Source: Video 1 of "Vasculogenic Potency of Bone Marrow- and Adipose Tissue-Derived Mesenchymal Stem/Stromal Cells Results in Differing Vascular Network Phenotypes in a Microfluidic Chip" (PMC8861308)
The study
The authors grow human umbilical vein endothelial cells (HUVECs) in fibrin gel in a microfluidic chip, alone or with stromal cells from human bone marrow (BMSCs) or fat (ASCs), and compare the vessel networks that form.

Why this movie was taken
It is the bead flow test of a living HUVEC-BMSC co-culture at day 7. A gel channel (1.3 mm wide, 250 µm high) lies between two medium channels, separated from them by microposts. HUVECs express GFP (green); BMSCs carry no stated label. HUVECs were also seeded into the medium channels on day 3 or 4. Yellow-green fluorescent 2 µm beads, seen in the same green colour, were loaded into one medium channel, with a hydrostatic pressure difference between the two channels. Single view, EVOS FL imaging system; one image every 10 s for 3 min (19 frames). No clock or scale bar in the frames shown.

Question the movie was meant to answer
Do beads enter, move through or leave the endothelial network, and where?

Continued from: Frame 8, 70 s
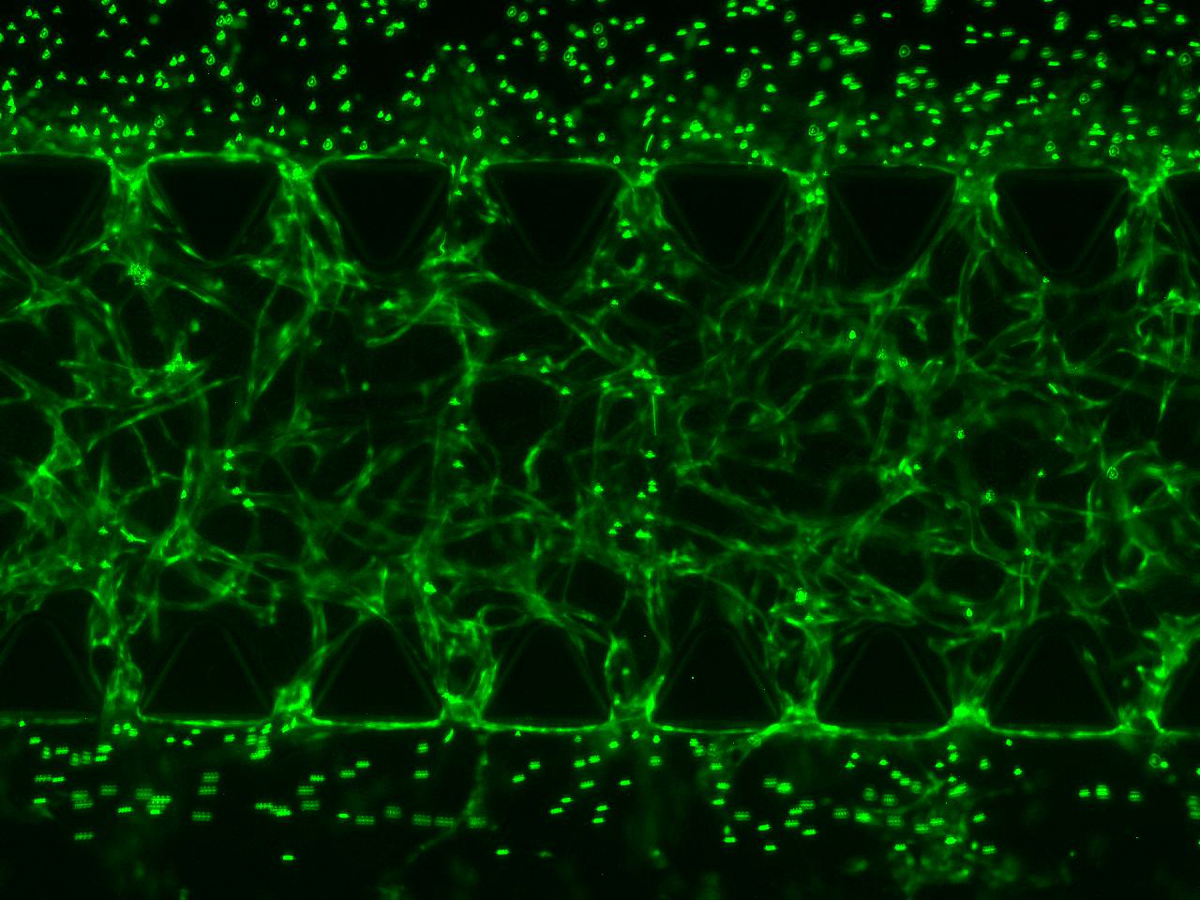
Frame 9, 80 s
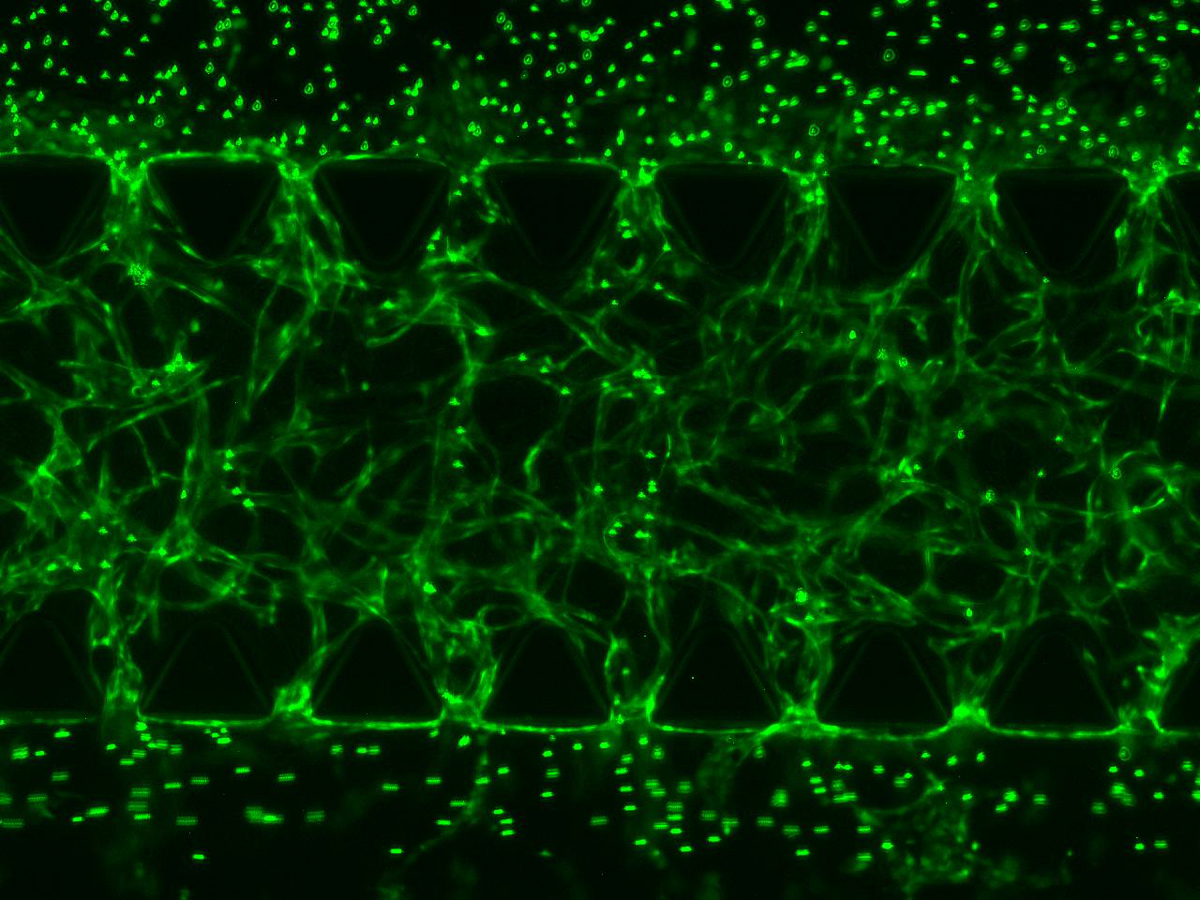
HUVEC lumens feeding the exit side are now delivering beads in a slow, intermittent way. In the exit-side network toward one end of the gel, new compact spots have joined the stationary ones, so several beads now lie along a curved line, as expected where narrow or low-flow vessels slow them. The spot crossed by a streak at 70 s is still exactly in place, now without the streak, which confirms that it is lodged and that the passing bead has gone.

The lumen feeding the central cluster remains perfused: a thin curved streak lies in the throat of the central inlet upstream, a short one lies in the branch above the cluster, and a faint arc runs around the lodged beads. The slanted streaks outside the two central inlets have mostly gone, so beads reach these mouths in ones and twos even while the vessel behind keeps flowing.

Beads have cleared from just outside one exit mouth, probably swept along the channel, although their identities are lost between frames. Others still lie outside the next. The endothelium and overall channel flow have changed little.

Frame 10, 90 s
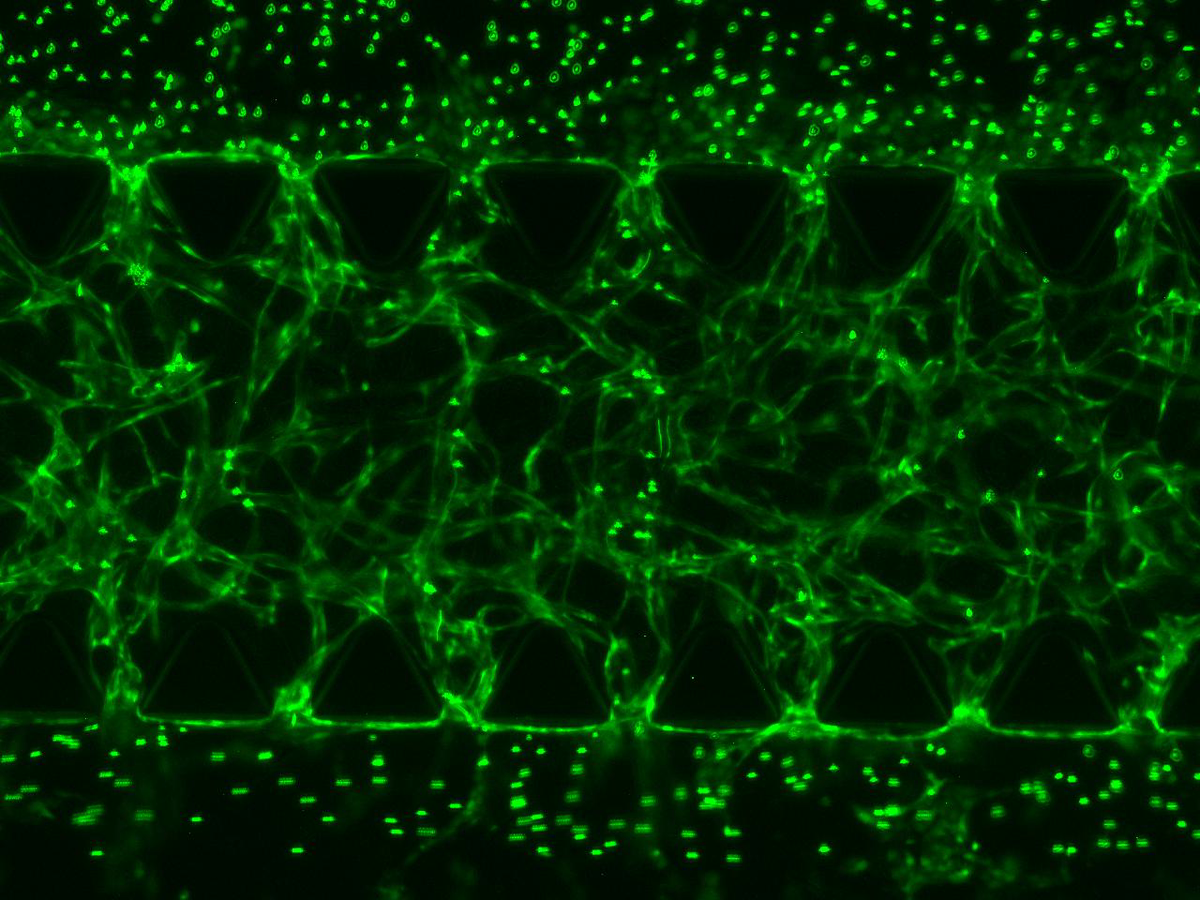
A HUVEC-lined exit mouth is now probably caught in the act of passing beads. A bright slanted streak lies inside a central mouth, pointing from its network side to the channel, with a blurred bead at the lip; upstream, further streaks follow the branch that leads down to this gap. Toward the next gaps, long streaks run through two more exit-side branches, so several outlets carry flow together.

The lumen feeding the central file of lodged beads is also still open, even though those beads stay exactly where they were. Two parallel thin streaks now run along it. They could be two beads passing in one exposure, or one out-of-focus bead drawn as a double line. Either way, flow probably slips past the lodged beads or leaves by a side branch, since a full plug would stop motion upstream.

Toward the exit side, a new compact spot sits in a branch leading to a gap. Near one end of the gel, the outermost spot in the curved line of beads has crept roughly 40 µm in 10 s while its neighbours have not moved. No bead is traced across, and the endothelium is unchanged.

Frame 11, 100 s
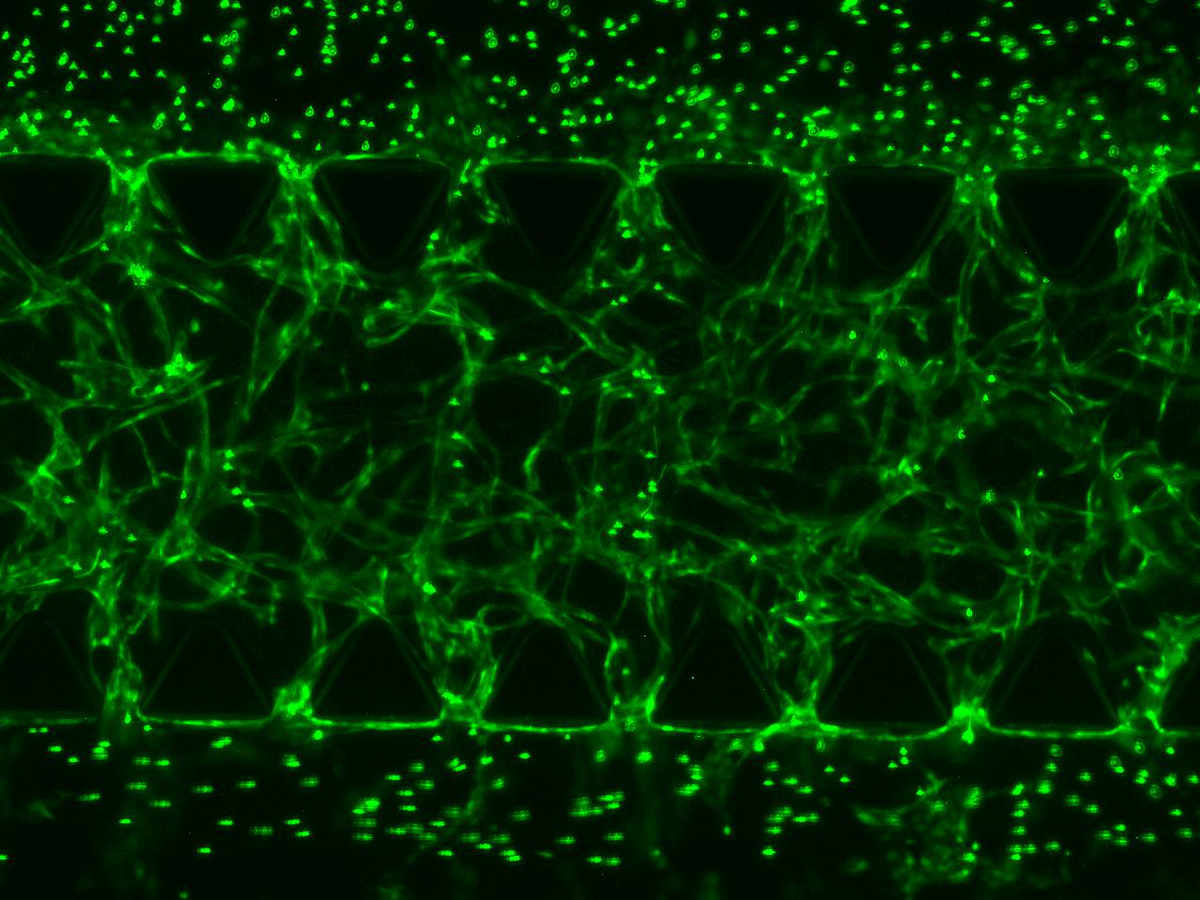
The HUVEC lumen around the central file of lodged beads still carries flow, and beads can apparently get past that file. The paired streaks upstream have gone, and a thin, winding streak now threads between the stationary spots, with a shorter one just above it. This favours flow slipping past the lodged beads over diversion into an upstream side branch, although a neighbouring vessel at another depth could look the same in this projection. The stationary beads have not moved, so they are probably stuck to the wall or in slow pockets.

Elsewhere, the short streak in a branch feeding one exit-side gap has gone, while another has appeared in a mid-gel branch farther along, so bead passage remains scattered and intermittent. New spots sit within one HUVEC-lined inlet, consistent with entry there. Two blurred beads now lie just outside a central exit mouth, but axial drift could also have brought them. The endothelium and the slow channel flow have changed little.

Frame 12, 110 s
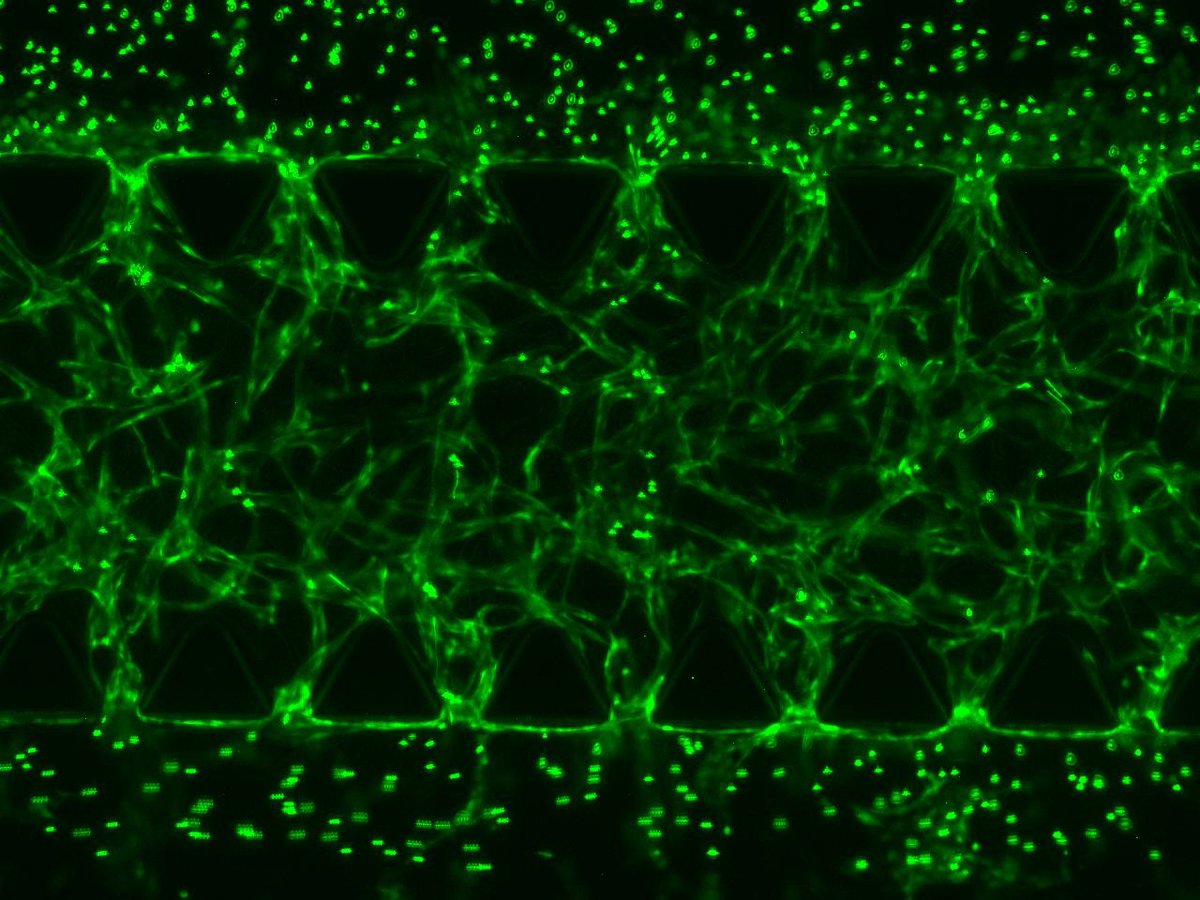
The HUVEC-lined inlet at a central gap is now drawing in beads from several directions. Short streaks fan around this mouth and converge on the endothelium, and a thin streak continues down the vessel throat inside, while most beads in the loaded channel remain near-dots; a few slanted streaks lie at the next gap. This is the clearest sign yet of local suction into the network, although one exposure still cannot give direction.

Two beads can be followed inside lumens. In a mid-gel branch, the middle of three spaced spots crept toward the exit side at about 0.5 µm/s from 20 to 90 s; it has now left its place, and a second bead sits against the next spot, with a thin winding streak just beyond. It has probably jumped down to its neighbour while another passed. Near one end of the gel, the moving spot has travelled about 75 µm since 80 s, sideways and slightly back toward the loaded side, so this part of the network probably loops rather than leading straight across.

Nearer the exit side, new streaks lie in two branches, one continuing to a mouth, and the paired streak in a branch farther along has lengthened. The central file remains lodged, but the streak threading it has gone. The endothelium is unchanged.

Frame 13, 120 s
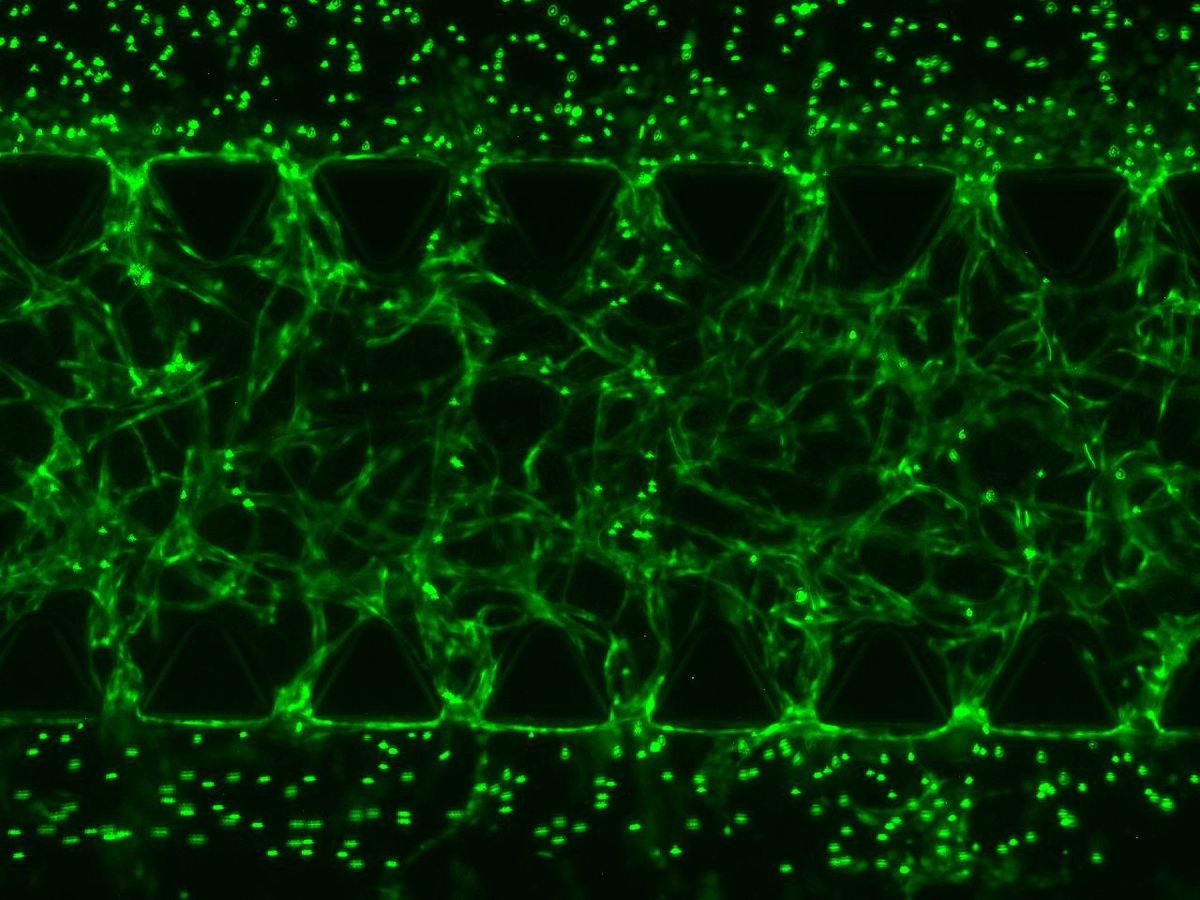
HUVEC branches now mark out what looks like a perfused path through much of the gel. Several thin streaks lie in succession from near the tip of a loaded-side post, past the earlier paired streak and into mid-gel, and another lies in the branch just above an exit-side gap. Separate beads probably share connected lumens here, although the joins between segments are not resolved and overlapping depths could mimic one route.

Along this line on the exit side, a stationary spot has become larger and brighter, probably because a bead stopped beside it. A curved streak follows a branch nearby, so flow also uses a side branch. A bead now sits at the lip of the exit mouth at the end of the path, consistent with outflow.

The fan of streaks at the central inlet has shrunk to one or two short, steep ones, so entry there comes in bursts. Streaks in the opposite channel are as short as at 110 s, while lumen streaks remain long, the longest about 230 µm. The central file remains lodged, with faint curved streaks beside it, and the endothelium is unchanged.

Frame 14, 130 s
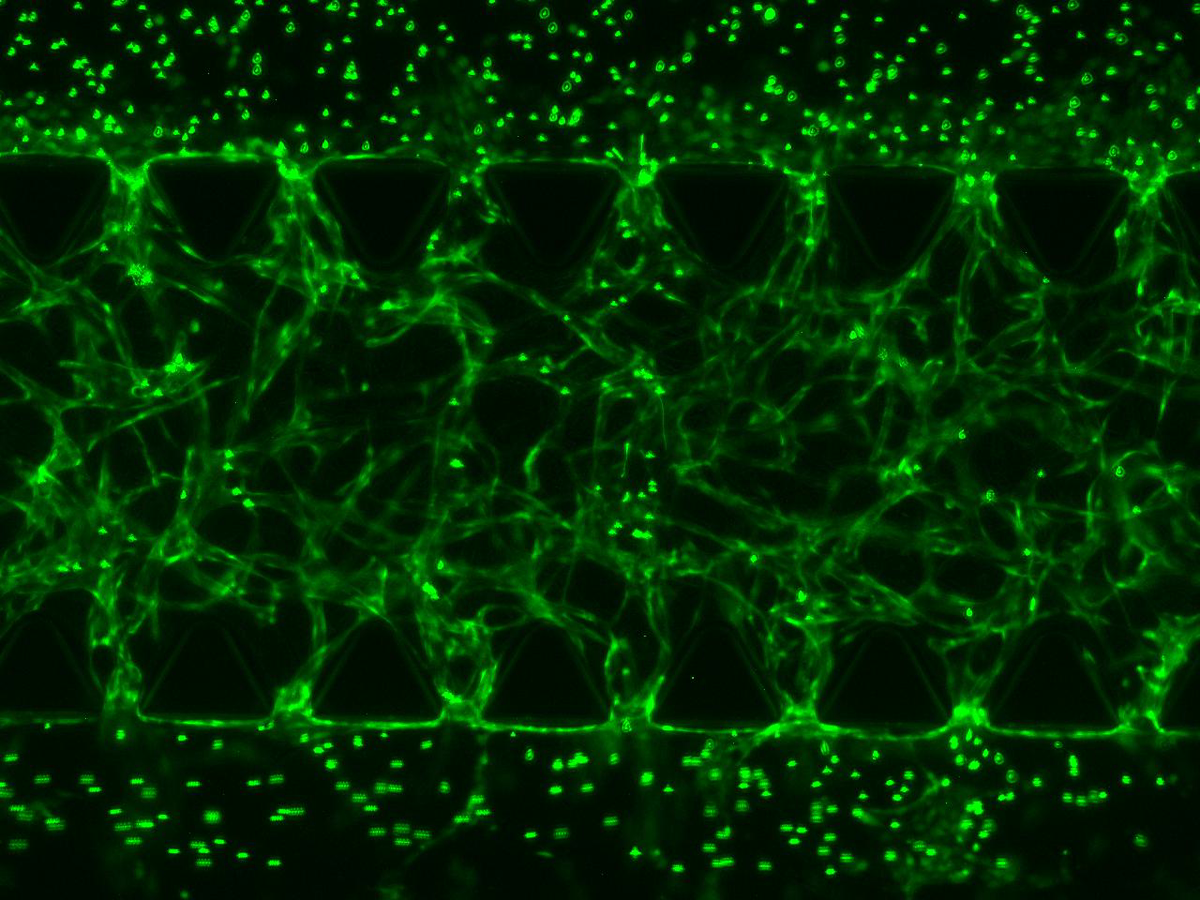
HUVEC lumens on the exit side have probably just delivered a group of beads into the opposite channel. At the mouth where a bead sat on the lip at 120 s, several beads now spread in a loose fan just outside the endothelium. Upstream, the enlarged spot has shrunk to its earlier size and a short streak lies farther down the branch leading toward this gap, so the bead that stopped there has probably moved on. This ties the 120 s path to an exit, the strongest evidence of outflow so far, though no bead is followed out and axial drift could add some.

The streaks along that path have gone, so beads pass in bursts while the vessel presumably stays open. On the loaded side, short streaks again converge at a central inlet, supporting intermittent rather than one-off entry. Below it, a thin streak runs toward the central file, where a short streak lies among the lodged beads. The endothelium is unchanged.

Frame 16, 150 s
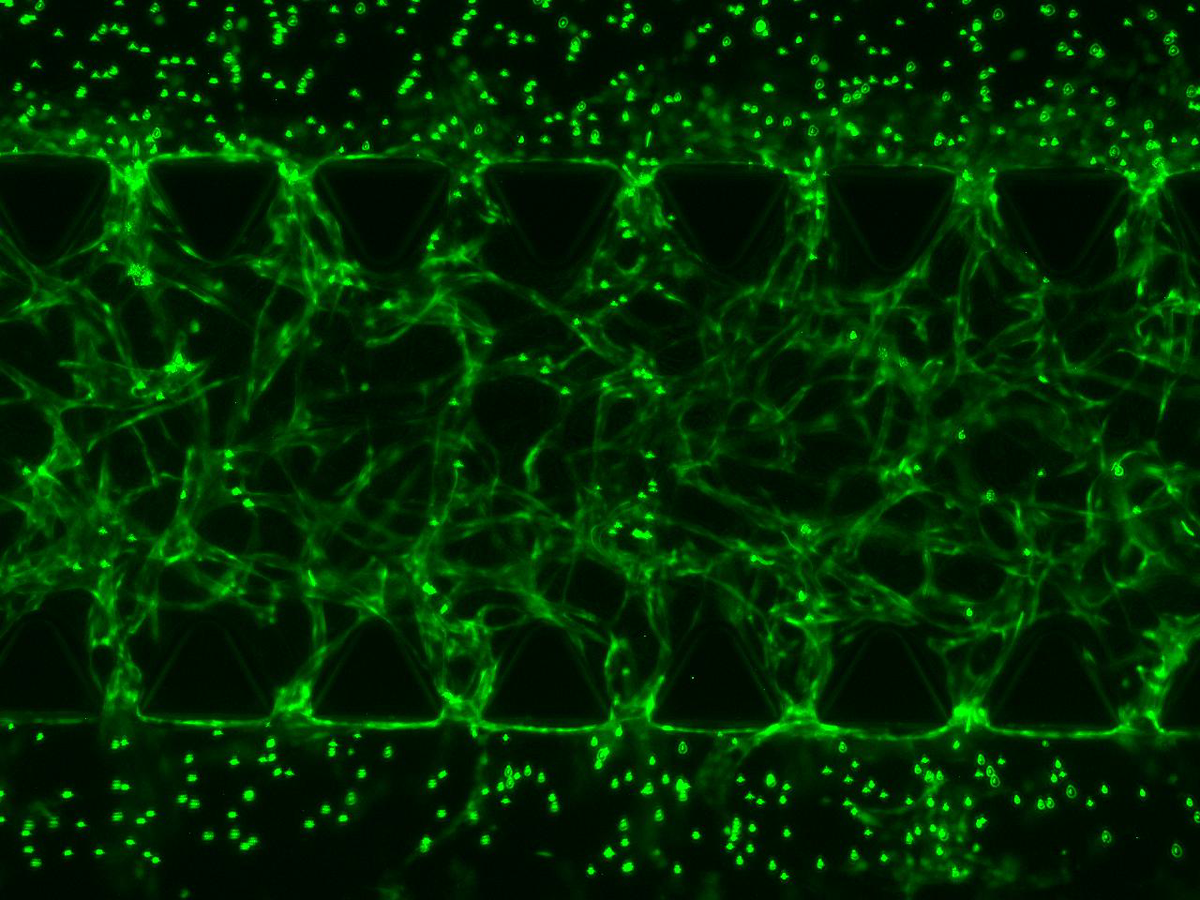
HUVEC lumens are still delivering beads to the exits after flow along the opposite channel has almost stopped, its streaks shrinking to dots by 140 s. At a central exit mouth, an out-of-focus bead lies at the lip at 130 s; its ring shape lets it be followed just outside at 140 s and farther out at 150 s, about 65 µm from the endothelium's edge toward the channel. Several beads come out behind it. With axial drift so weak, this is the best evidence so far that a bead leaves through a mouth.

In a branch leading to the neighbouring exit, a bead pair becomes a single spot as another appears just downstream, then about 70 µm farther along. Below, a streak beneath a bright clump gives way to a compact spot. Beads probably advance here in short steps, pausing where the lumen is narrow or flow weak.

Curved streaks beside the mostly unmoved central file suggest a bypass, possibly at another depth. On the loaded side, the inlet fan is absent at 140 s, but by 150 s short streaks again stand at the lips of two central inlets, so entry continues in bursts. The endothelium is unchanged.

